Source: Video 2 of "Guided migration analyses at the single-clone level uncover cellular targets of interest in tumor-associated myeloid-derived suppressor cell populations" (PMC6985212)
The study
The authors use microtextured surfaces and single-cell tracking to study the motility of myeloid-derived suppressor cells (MDSCs), immune cells that suppress anti-tumour immunity. The model is the mouse MDSC line MSC-2, filmed on textured surfaces and on flat tissue culture polystyrene for comparison.

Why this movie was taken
It shows unsorted MSC-2 cells in regular culture medium on textured polydimethylsiloxane (PDMS), an array of parallel ridges and grooves (about 2 µm wide, 2 µm tall, 2 µm spacing), seen as fine vertical lines in the frames. The flat-surface comparison is not in this movie. Single panel, greyscale transmitted light on an inverted microscope; no fluorescent marker. Cells were seeded and left to adhere for several hours before filming. The methods give one image every 10 min for over 16 h; the file has 50 frames, so the interval between movie frames and the total time covered are unsure. No clock or scale bar is printed.

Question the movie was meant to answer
How do the shape and movement of individual MDSCs behave on a surface with parallel ridges and grooves?

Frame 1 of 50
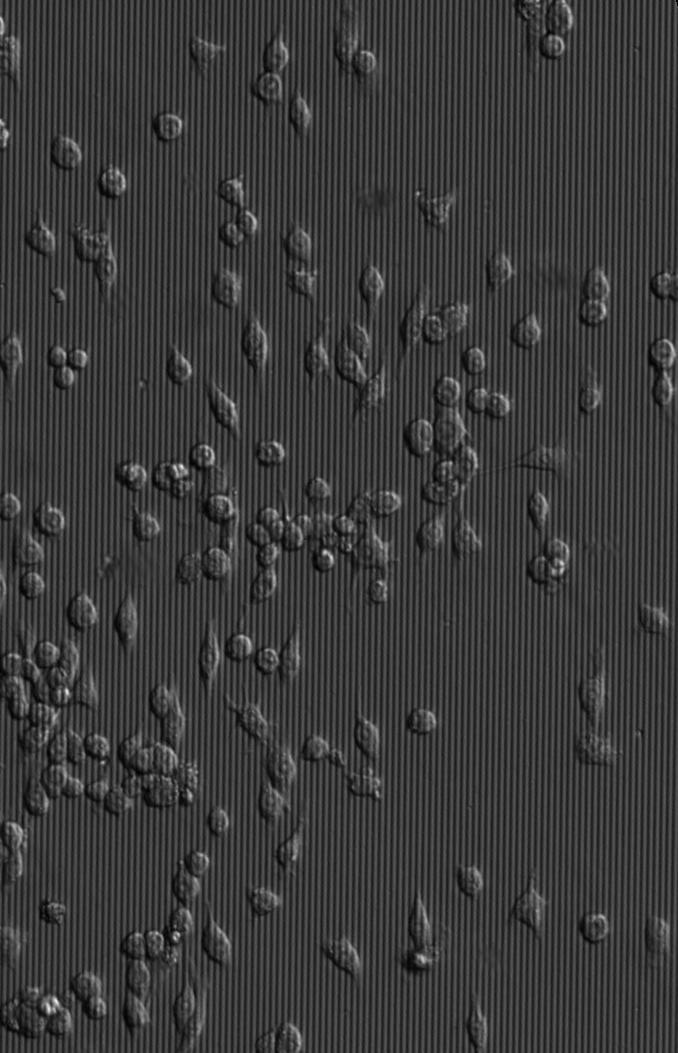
MSC-2 cells, an immortalised mouse line modelling myeloid-derived suppressor cells, are adhering here to a surface that offers anchorage in one repeated direction. In the body, such cells must migrate into tumours to restrain T cells, partly through arginase and nitric oxide. Crawling generally couples actin-driven protrusion at the front to adhesion and to myosin-driven retraction at the rear. In other cell types, narrow ridges confine adhesions and actin bundles, favouring extension along the ridge, a response called contact guidance. The movie tests whether that bias shapes these cells and steers their paths.

After hours of attachment, the population is already mixed. Many isolated cells are spindles with tapered ends pointing along the ridges, so guidance has probably begun, although each body spans several ridges. Others remain round, which could mean weak adhesion, a pause between migratory phases or preparation for division. Alignment is not absolute: a few cells are ragged or multipolar, and one spread cell sends a long, thin process across the ridges toward a cluster. Many cells sit in clumps, where neighbour contacts may compete with the ridges as cues. A still frame cannot show which cells are moving, or which end of a spindle leads.

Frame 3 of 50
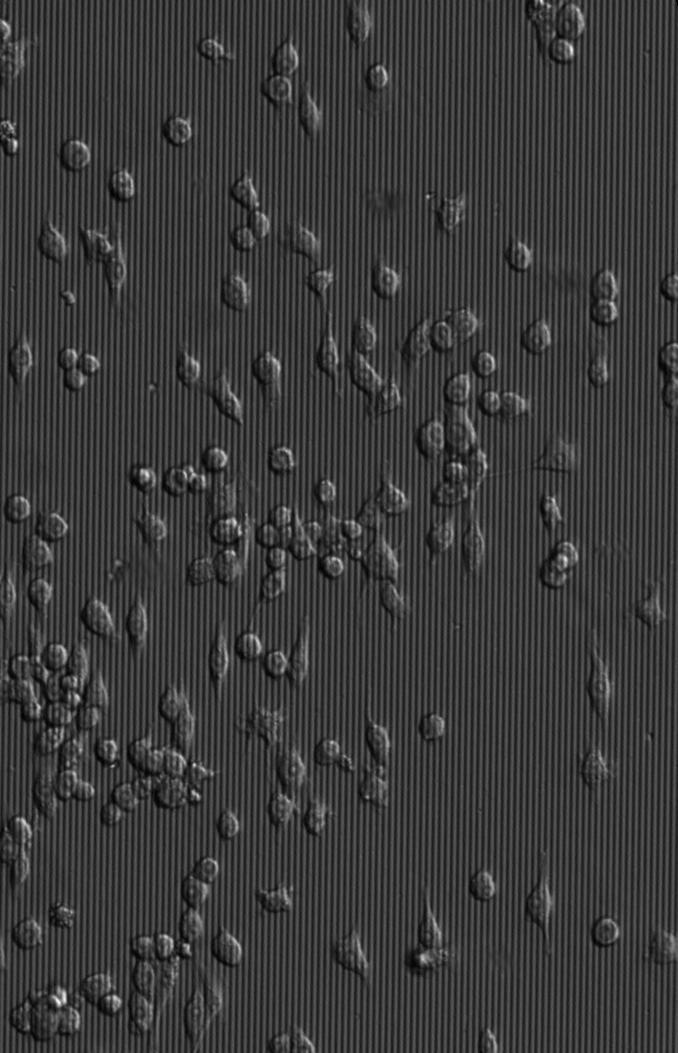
The MSC-2 cells are switching between shapes rather than steadily becoming spindles, so the mixture noted earlier is at least partly individual cells changing state. Near the top, a three-pointed cell draws in its arms and rounds up within one interval, leaving only a short tail. Lower down, a spindle contracts into a teardrop as its body slides along the ridges. Others do the reverse: a cell below the central cluster stretches into a narrow spindle, and a broad cell in the lower right becomes sharply bipolar. This fits cycles of actin-driven extension and myosin-driven retraction, with the ridges probably stabilising protrusions along their axis.

Displacement is uneven. One touching pair separates along the ridges, while many round cells merely share the field's small drift, so they are probably not crawling. The long process across the ridges persists, which suggests its attachment to the cluster can resist the topographic bias. Two intervals are too short to establish persistent direction.

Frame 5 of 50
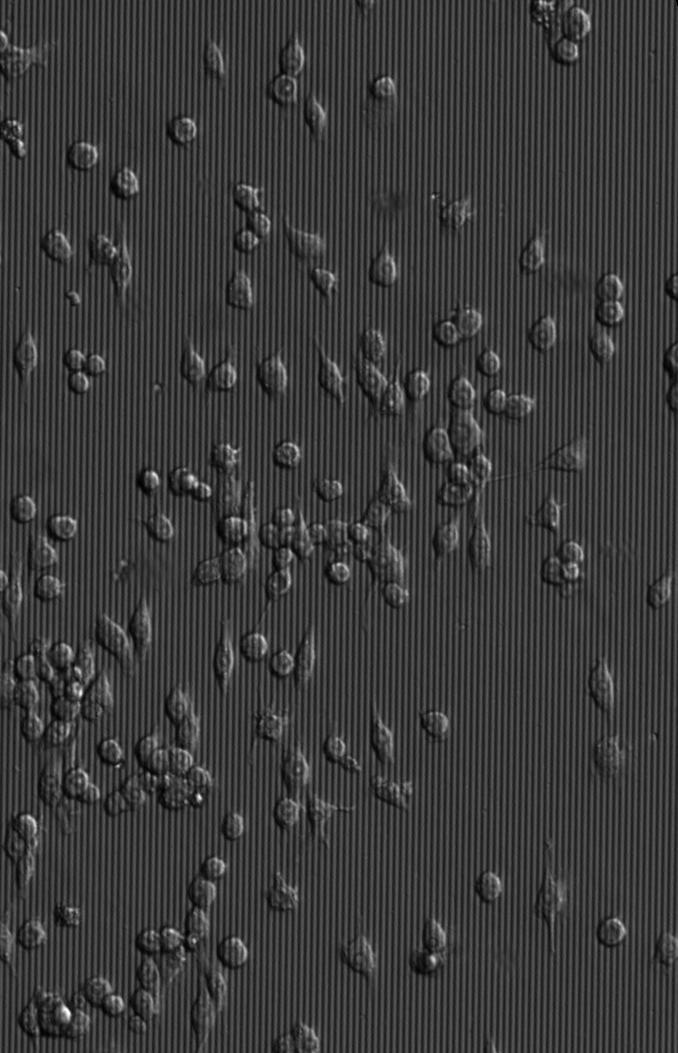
The MSC-2 cells are now showing both halves of their shape cycle, and rounding proves reversible. The cell near the top that had drawn in its arms has re-extended as a slim, ridge-aligned spindle, so its rounding was a pause rather than detachment or death. Elsewhere, an elongated cell leaves its neighbours at the upper edge of the right-hand cluster, travels nearly two body lengths along the ridges, and ends up compact. Two other cells shift the opposite way, so the ridges set an axis without choosing a direction, as expected of a symmetric texture.

Guidance remains incomplete. Two lower-central cells spread or push processes across the ridges, probably because actin protrusions can still bridge the narrow grooves. A thin ridge-parallel process between two upper cells has disappeared, through retraction or breakage, while the cross-ridge process to the cluster persists. Most round cells still only drift with the field. The exception is the lower cell of the pair that separated near the top: it keeps creeping along the ridges with a thin, flat sheet spread on the side away from its old partner. Another, above the central clump, has become notched; this could be early division or blebbing.

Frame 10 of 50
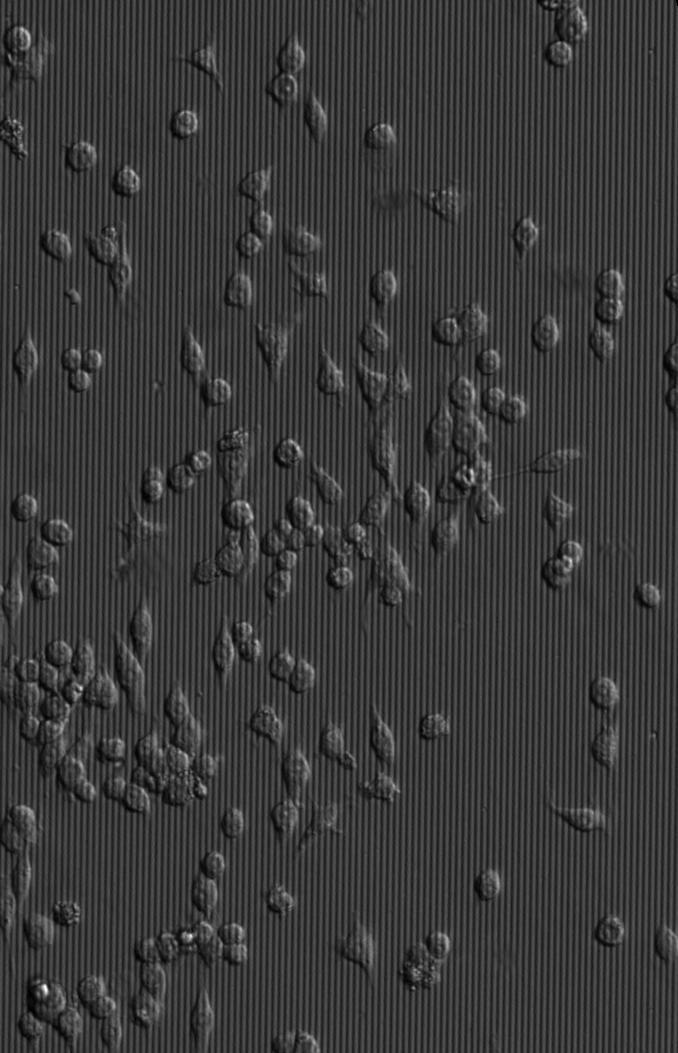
The MSC-2 cells now travel in two different shapes. The compact cell that left the upper edge of the right-hand cluster stretches into a spindle, glides about 75 µm farther along the ridges (about five body lengths, taking one ridge repeat as 4 µm), then shortens again. The round cell released from its partner near the top covers about 30 µm along the ridges without elongating, its flat sheet facing the way it moves like a broad leading lamella. Elongation is thus one crawling mode rather than a requirement, and rounding need not mean a pause.

The axis can still be overridden. The bipolar cell at lower right broadens, moves along the ridges, then turns across them trailing a tail. The cell tethered to the right-hand cluster also narrows along its cross-ridge process, as though held under tension.

Rounding has another role too: two large round cells, one below the central cluster and one beside the lower chain, are each replaced by two smaller touching cells, most likely through division. The notched cell, by contrast, became a single spindle, so it was not dividing. A lower-central cell has turned coarse and granular, possibly dying, while several former spindles have rounded.

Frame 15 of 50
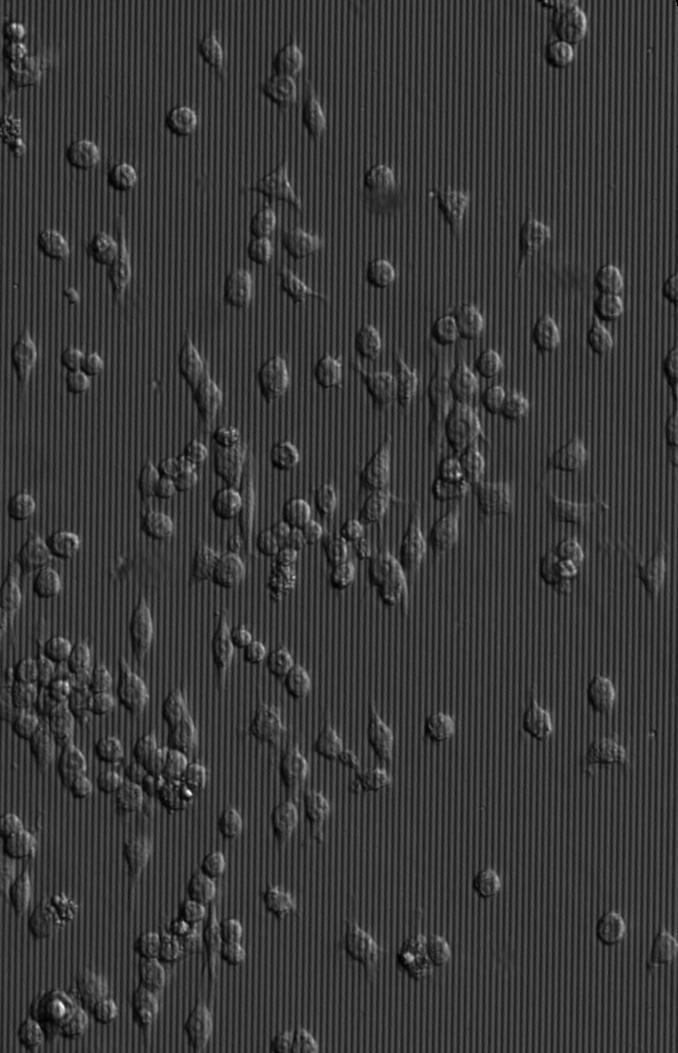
The MSC-2 cells keep cycling through shapes, and the ridges recover control of a cell that had escaped them. The lower-right cell that turned across the ridges first compacts, then re-extends along them and climbs about four body lengths (65 µm), also shifting back across several ridges, and ends as a teardrop with a trailing or leading tip that stills cannot distinguish. Its detour was therefore temporary. The tethered cell loses its link to the right-hand cluster early in the interval, shortens and later spreads; it is not pulled in, so the process probably detached or broke at its cluster end. Near the top, the round cell with a leading sheet keeps advancing along the ridges, still without elongating.

An isolated round cell at the right and one above the central cluster become ridge-aligned spindles, while two pointed upper-central cells round up in place. The population thus stays mixed. A round cell at the upper left is replaced by two smaller ones, probably by division; the earlier daughters remain round and close together. One cell below the central cluster turns abruptly coarse, possibly apoptotic blebbing.

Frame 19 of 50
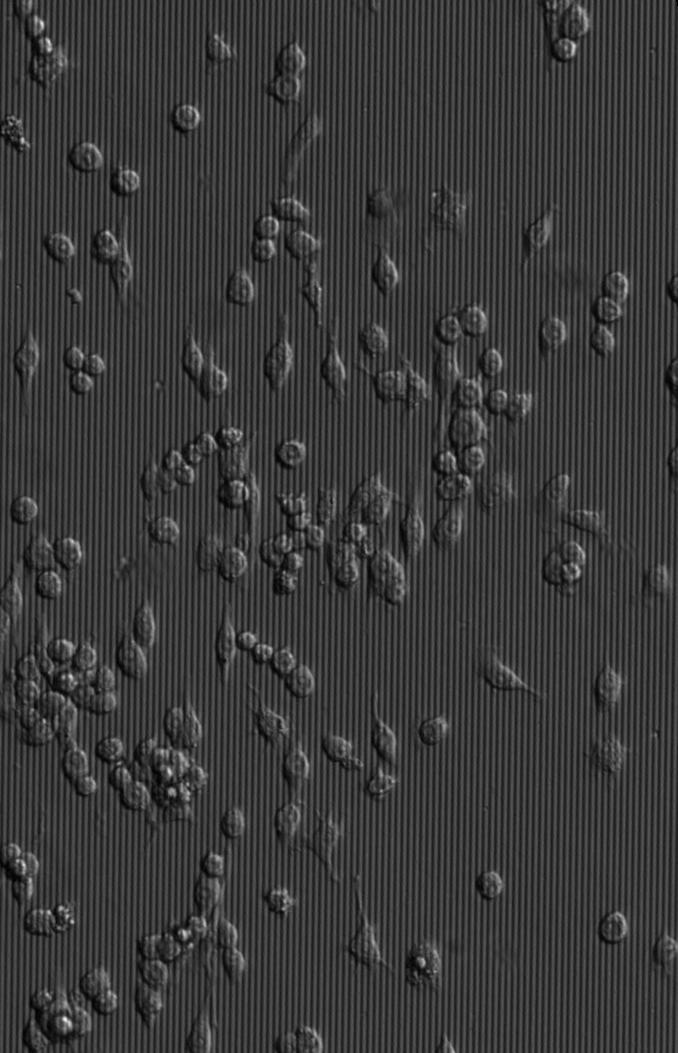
The MSC-2 cells are using elongation both to travel along the ridges and to pull away from neighbours. At the bottom, a round cell touching a coarse, probably dying cell spreads, stretches into a spindle and crawls along the ridges toward the field's lower edge, leaving that cell behind. Mobile cells can therefore leave such contacts. Near the top, a spindle that had lain aligned but still since the first frame flattens and crawls toward the upper-central group. Two round upper-central cells, by contrast, sharpen into spindles without travelling far, so alignment permits migration but does not by itself start it.

Guidance is still escapable: the lower-right teardrop first forms a ridge-aligned spindle, then shortens and moves obliquely across the ridges, trailing a tail that is probably its slowly detaching rear. Shape change can also be brief and unproductive. A round cell left of centre flattens, extends processes across the ridges and rounds again almost in place, perhaps because its new adhesions failed to mature. The coarse cell below the central cluster has condensed and stayed granular without re-spreading, which strengthens the case for death.

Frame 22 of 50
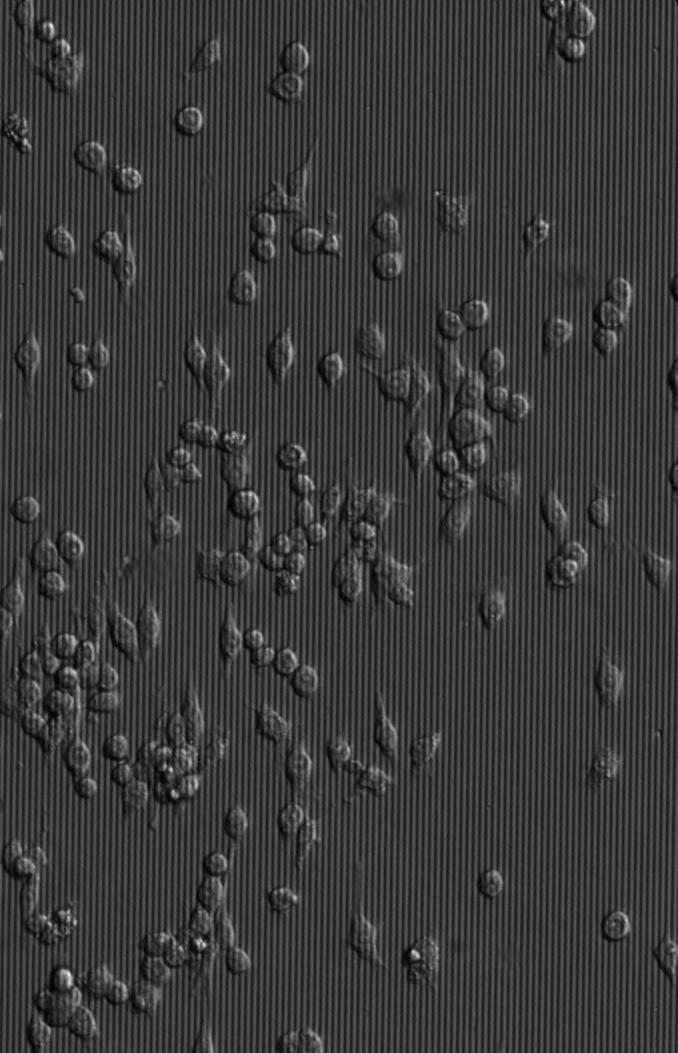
The lower-right MSC-2 cell returns to the ridge axis after crossing it. It pulls in its oblique tail, climbs about 40 µm along the ridges while compact, and ends with a short body lying along them. The round cell descending from the top also advances behind its leading sheet until it meets a stationary cell, so compact cells can clearly crawl, the tailed one probably once its rear adhesion released.

Runs can also reverse. The cell that earlier glided from the right-hand cluster toward the central one, and rested there as an aligned spindle, now goes back along nearly the same ridges for about 50 µm, fastest at first, and stops beside the right-hand cluster. The ridges hold its axis while front and rear probably exchange roles. By contrast, the spindle left of that route rounds almost in place.

Contacts are also being remodelled. A cell at the top of the central clump loses its jagged outline, and the clump extends as a chain to the round cell above. In the upper-central group, the long spindle that set off from the top slides in among its neighbours, leaving its tail behind, while one neighbour briefly spreads across the ridges; cell contact may compete with topography here.

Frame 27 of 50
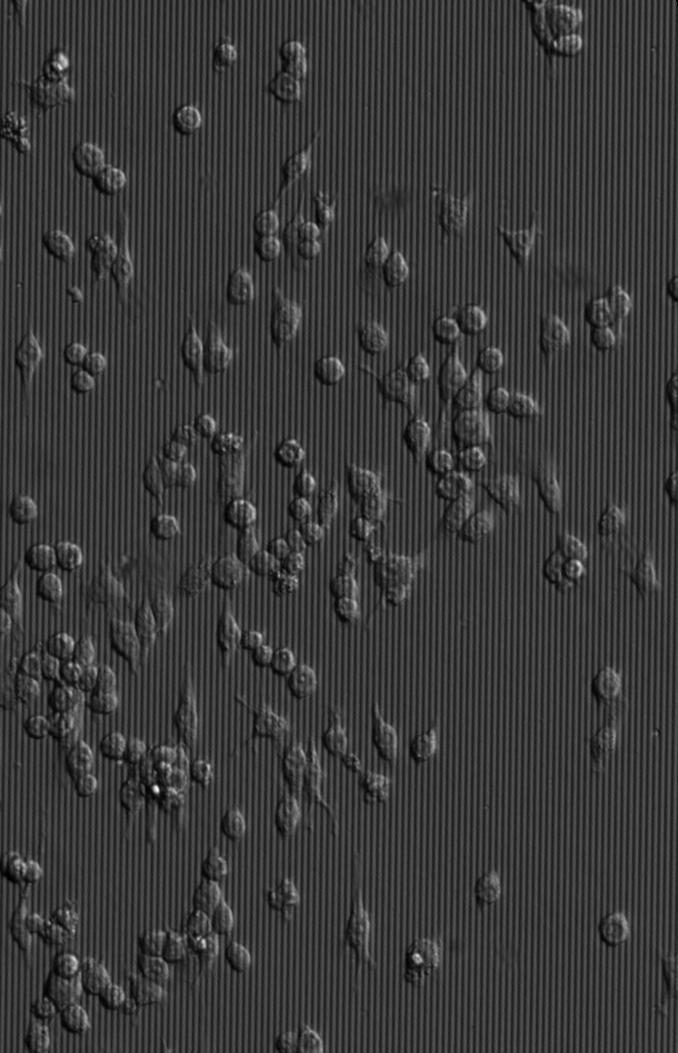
The MSC-2 cells are using the ridges as routes between groups, arriving at contacts as well as leaving them. The lower-right cell that had just regained the axis turns across it again, broadens with little progress, then climbs and ends compact against the lower edge of the right-hand cluster. One cell can thus lose and regain guidance repeatedly while still advancing along the ridges. Another emerges from the top of the lower-left clump, climbs several body lengths and settles beside two aligned spindles. Adhesive contact may halt arriving cells, but these could be chance encounters, and attraction is not shown.

Contact does not always stop movement: a lower-central cell slides upward past its neighbour, trailing a long tail. Guidance also remains partial. The former spindle near the top edge shifts slightly across the ridges, reverses and rounds up, while an upper-right teardrop becomes three-pointed, perhaps through competing protrusions. At lower right, a stationary aligned cell rounds in place as the ragged cell below narrows and extends toward it.

Two large round cells, one in the upper-central group and one in the pair at the top, are each replaced by two smaller touching cells, probably through division. Most other round cells stay put.

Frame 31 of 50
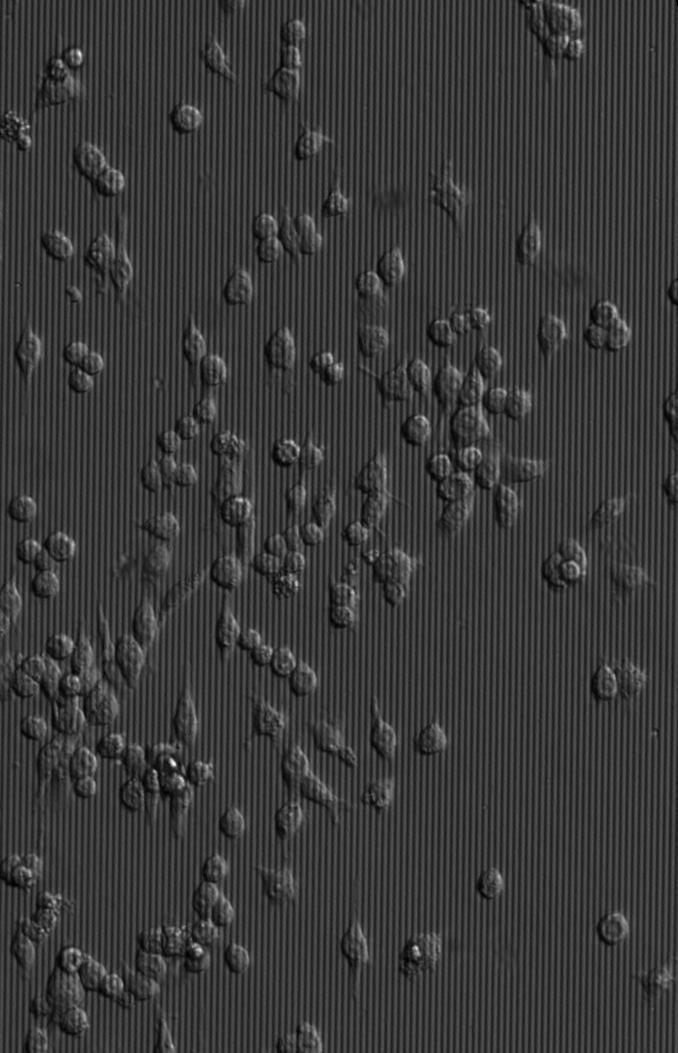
MSC-2 cells can stay elongated while ignoring the ridge axis, most clearly next to contacts. Left of the central cluster, a granular cell touching a large round neighbour extends obliquely across the ridges, step by step, until it bridges to the aligned spindles below. Being held at one end may let protrusion at the other outcompete guidance, though whether it pushes out or is pulled is unclear. Beside the right-hand cluster, the cell once tethered to it, lately an aligned spindle, climbs a little, broadens across the ridges and joins the cluster's edge. No long process linked it beforehand, so it probably crawled back rather than being reeled in.

Guidance still acts elsewhere. The three-pointed upper-right cell compacts, then sharpens into an aligned spindle, so its competing protrusions resolved to one axis. At far right, the ragged cell climbs along the ridges early on, then stops and spreads beside its neighbour, another arrival that ends at a contact. In the upper-central group, the neighbour that had spread across the ridges is now a tilted spindle held to a round cell by a thin process; it loses that link and shortens.

A round cell left of the right-hand cluster and another at its upper edge are each replaced by smaller touching cells, probably through division.

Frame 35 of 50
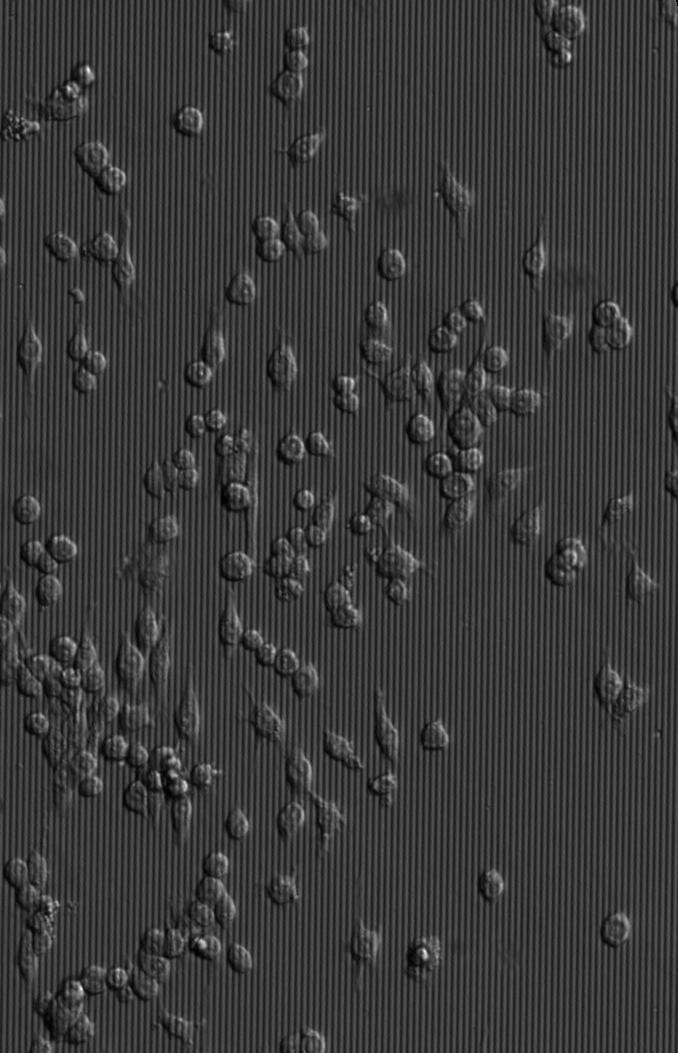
The contact-linked detours mostly resolve back onto the ridges. The granular MSC-2 cell that bridged obliquely left of the central cluster loses its upper contact first, shortens toward the aligned spindles, then slides alongside them as a spindle. Its bridge was thus a crossing between groups, probably completed when its rear adhesion released. Below, a lower-central cell briefly extends a curved process across the ridges to a neighbour, withdraws it and realigns, so contact across the ridges need not last.

Neighbouring cells also change shape independently. In a touching pair above the central cluster, the spindle rounds up while its round partner stretches along the ridges. Nearby, the round cell that set off near the top leaves the neighbour it had been touching and continues about 20 µm along the ridges. The flat region between it and the cell below is probably its own leading sheet, shortening as it closes the gap.

The right-hand cluster remains mobile: the cell that arrived at its lower edge is probably the one now climbing its right side, while a lower-edge spindle broadens and moves off obliquely. Contact therefore does not permanently stop cells.

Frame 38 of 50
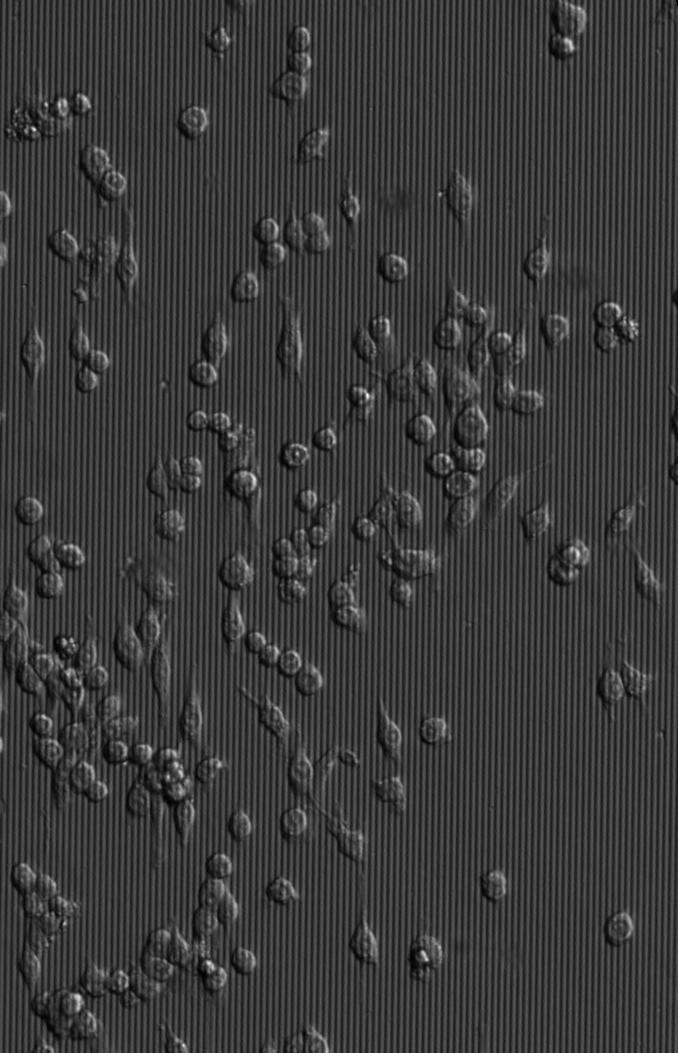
Short slides past neighbours and some re-alignment dominate now. On the right-hand cluster's flank, the climbing MSC-2 cell gains about another 40 µm along the ridges, passes a round neighbour and ends as a spindle beside it; at the left edge, another slides up alongside its round partner and sharpens. Contacts can therefore be exchanged without stopping movement. The ragged upper-central cell abruptly becomes a slim, aligned spindle, while the three-pointed cell right of the cluster rounds almost in place.

Long processes still escape guidance. A lower-central cell shifts down and away from its upper neighbour but keeps an oblique thread toward it, probably a slowly releasing adhesion or retraction fibre, and a thin ridge-parallel process now spans the gap to the teardrop below. The nearby pointed cell collapses into a narrow, curved form. The once-tethered cell, still at the cluster's lower right flank, narrows into a spindle that lies oblique to the ridges with a thin tail, so a stretched cell need not adopt their axis.

One cell of the far-right trio turns coarse, as does one in the lower-left clump; both may be blebbing or dying.

